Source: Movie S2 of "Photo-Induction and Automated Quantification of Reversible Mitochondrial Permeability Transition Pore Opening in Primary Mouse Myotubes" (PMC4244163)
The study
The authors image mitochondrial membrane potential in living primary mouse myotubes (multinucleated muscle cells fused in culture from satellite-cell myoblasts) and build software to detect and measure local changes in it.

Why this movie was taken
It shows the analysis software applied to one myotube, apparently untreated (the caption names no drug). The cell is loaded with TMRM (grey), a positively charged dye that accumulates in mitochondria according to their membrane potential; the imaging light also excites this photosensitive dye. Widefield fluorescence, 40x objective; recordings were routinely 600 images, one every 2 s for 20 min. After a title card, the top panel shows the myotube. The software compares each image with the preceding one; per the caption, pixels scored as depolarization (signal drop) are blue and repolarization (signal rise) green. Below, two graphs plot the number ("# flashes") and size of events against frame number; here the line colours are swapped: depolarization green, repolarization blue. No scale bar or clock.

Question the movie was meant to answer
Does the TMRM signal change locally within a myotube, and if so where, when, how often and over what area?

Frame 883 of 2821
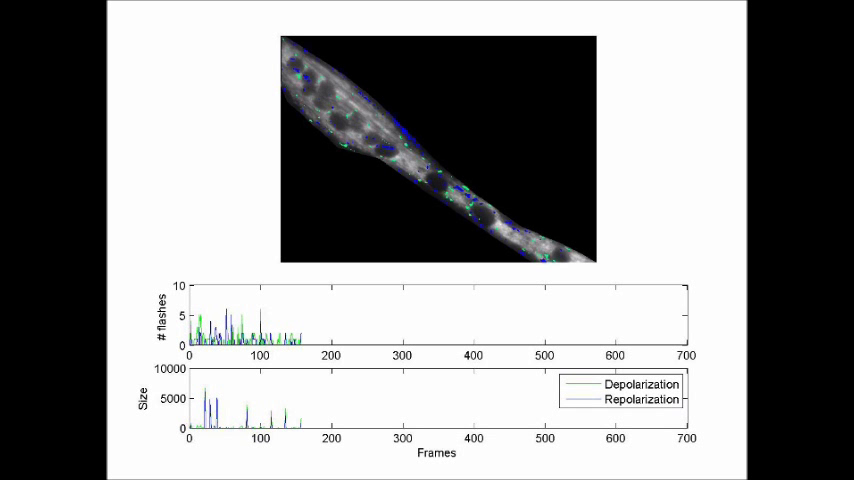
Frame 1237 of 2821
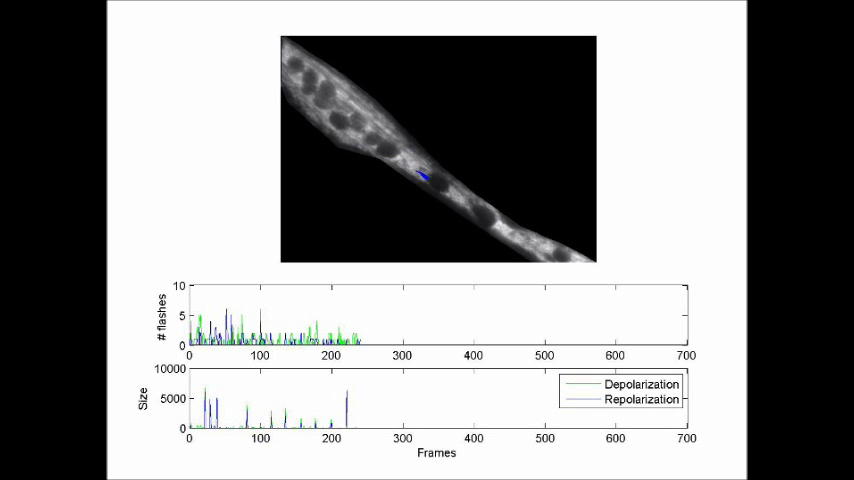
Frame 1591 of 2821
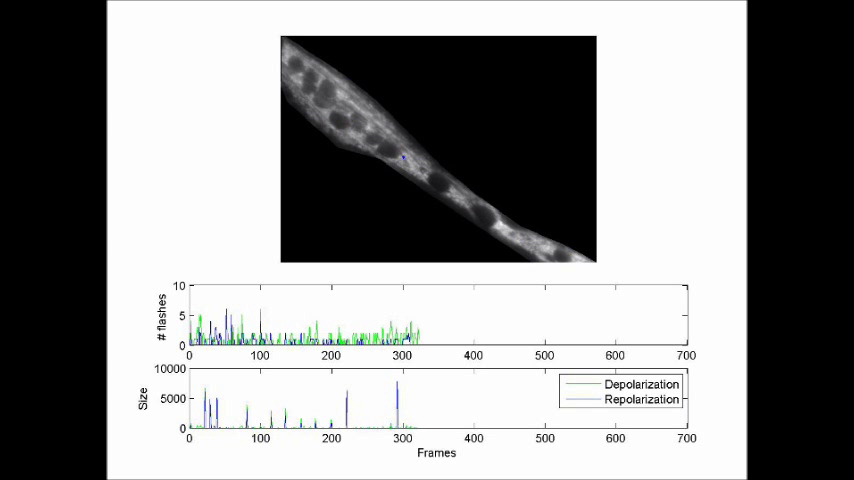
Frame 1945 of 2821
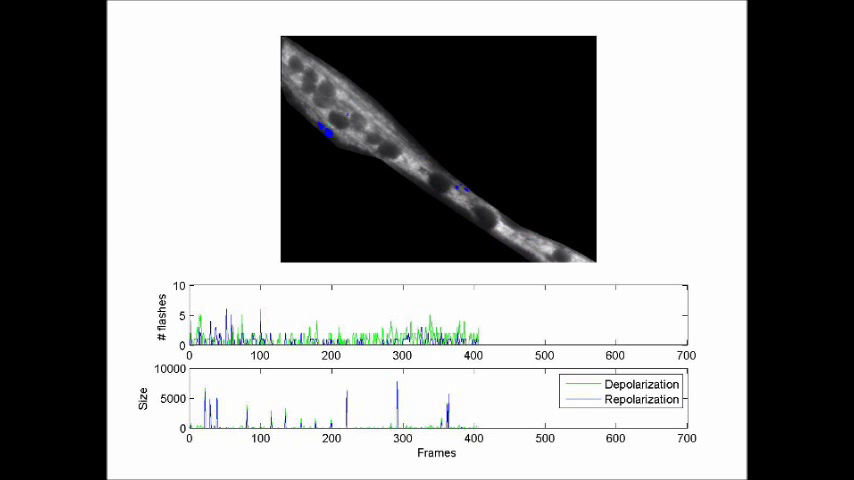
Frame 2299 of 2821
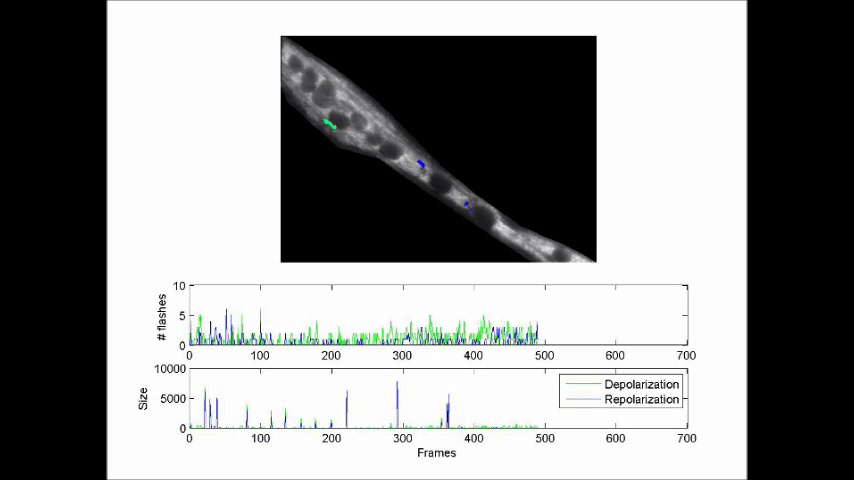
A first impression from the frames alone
One internuclear compartment is the hotspot, and it dims while its two nuclei draw closer. Seen: losses recur in this compartment at 967, 1370, 2095, 2176, 2418 and 2498. It includes the deepest reversible discharge, to about 60%. TMRM there changes from bright to dim and mottled, while cytoplasm just beyond the second nucleus stays bright under the same light, so uniform bleaching does not explain the difference. The first single-file nucleus advances along the axis by about a quarter of a nuclear diameter more than most other nuclei, so the gap should narrow by about that amount. The notes treat nuclear movement and flashing separately. Inference: an advancing nucleus may compress, shear or displace mitochondria and make them prone to depolarize or swell. Alternatively, cytoskeletal traction moves both, or displacement and thinning of this cytoplasm produce the dimming and some false flashes. Recovery is still incomplete near the first nucleus at the end.

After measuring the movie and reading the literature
Flickering mitochondria cluster between two slowly converging nuclei
In one muscle cell, mitochondria in one of three measured gaps between nuclei lose and regain their charge most often, and that gap shrinks slightly during the recording, but whether the moving nuclei have any part in it is untested, and the paper's own map already shows the hotspot.

First, what could not be tested: whether nuclear movement causes mitochondrial discharge. That needs a mitochondrial label indifferent to potential, inhibition of the motors, and many independent converging pairs. Here there is one recording; the paper's other movie is that same recording without overlays (registration r = 0.991). It is useful as near-raw data, not as a repeat.

Seen in this one cell: one of three internuclear gaps shortens, by 5.5% between nuclear centres and about 9% edge to edge. The nucleus said to advance moves no more than the last cluster nucleus. The shortening gap is the most active of the three by marked area (116 against 72 and 58), and of seven gaps in two myotubes at four detection thresholds. Its activity comes in bouts, so it leads its neighbour in only 10 of 15 time blocks, and counts of separate regions differ much less than area. It holds the deepest discharge, to 0.60, which drops as a step, holds and recovers.

Mostly not confirmed: progressive dimming. The movie's display gain rises from 1.05 to 1.54 relative to Movie S1, and the whole cell fades. Once this is corrected, the compartment's upper envelope stays at its starting level and its mean ends at 0.987, although two of five subregions end 9% low and other ROI choices give 0.90-0.92. One cited event, at frame 967, is a whole-cell artefact.

On cause the evidence is mixed. Against a nuclear influence: constant-length gaps also become more active; the association within this gap weakens from -0.61 to -0.26 once the common time trend is removed; narrowing rate has the wrong sign; and the one other converging pair, in a second myotube, shows only a small, threshold-dependent change. For it: this gap's late rise is the steepest, and across seven gaps more narrowing goes with a larger rise (rho = -0.75, p = 0.052). Those gaps come from two cells, are not independent, and four are very short.

I favour ordinary photo-induced flickering in a recurrent domain (about 78%); a nuclear influence is about 10%. The source paper, the nearest known work, maps this domain in this cell in Fig 6B-C, beside a second hotspot, and calls such places hotspots. Local reversible units are known in muscle fibres, and gathering mitochondria around the nucleus by Kif5b loss leaves flash frequency unchanged. What remains new is one modest coincidence in one cell.

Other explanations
(1) Converging nuclei mechanically promote depolarization, about 10%. For: 1 of 3 gaps shrinks in this cell and it is the most active; gap length and events correlate at r = -0.61 in B; the 7-gap trend (rho = -0.75, p = 0.052) has the predicted sign. Against: after detrending the r in B is only -0.26; narrowing rate against events has the wrong sign (r = -0.32); the other converging pair, P1-P2, changes little (2.0 to 2.6 x10^-3 at the 8% threshold; 6.2 to 5.7 at 6%; 0.5 to 1.6 at 10%; 4.9 to 4.0 with the earlier masked ROI); density peaks toward the slower nucleus N2.

(2) Displacement, thinning or focus gives false losses, about 6% as main cause. For: four whole-cell false detections; bright marks at a retracting neighbouring cell edge in my own map (inference). Against: sharp reversible step at the deepest site; stable cell-wide sharpness index. Only that one event was traced in detail, so some counted events may be motion.

(3) Gradual local TMRM loss, about 6%. For: two axial bins end 9% low, masked ROI 8-10% low. Against: flat upper envelope.

(4) Shared cytoskeletal traction moves nuclei and mitochondria: untestable here; could coexist with any of these.

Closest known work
PMC4244163 (opened; source and nearest): same cell, same hotspot mapped, reversible light-induced flickering. Left as new: only that this 1 gap shortens by about 9% and becomes more active late, in 1 cell.
PMC2946926 (opened): superoxide flashes with TMRM depolarization in discrete units of mouse muscle fibres; no nuclear convergence.
PMC8304904 (opened): mitoflashes in perinuclear mitochondria of mouse myofibres, some with calcium efflux when CypD is overexpressed; no nuclear movement.
PMC5020656 (opened): flash frequency unchanged when Kif5b loss gathers mitochondria around the nucleus in NRK cells; argues against motility as a general driver.
PMC12559808 (opened): PRDX5 loss disturbs nuclear spreading and lowers TMRM in myotubes, and oligomycin increases nuclear clustering; here mitochondria affect nuclear position, the opposite direction.
PMC5679753 (full text word-searched without a match; abstract only): mechanical force triggers mitochondrial fission; not nuclear, not depolarization.
PMC5640514 (listed, not opened): microtubule-dependent nuclear positioning in muscle cells.

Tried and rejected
Fixed full-frame registration failed; template scaling worked. First event detector ran out of memory; rerun at half resolution. Frame-wide means in a check included the white margin and were discarded. Dimming read from the Movie S2 display was rejected because its gain drifts.

My first statement that the second converging pair shows 'no rise' was too strong: with fixed-shape strips its sign depends on threshold, so it now reads 'no comparable rise'. My first reliance on r = -0.32 was also incomplete: it tests narrowing rate, whereas gap length itself gives -0.61 raw and -0.26 detrended. The 7-gap correlation came out in favour of the rival and is reported. Strips in the second myotube are 33 px wide across short gaps and include cytoplasm beside the gap. Only every fifth encoded frame was available, so brief events are undersampled.

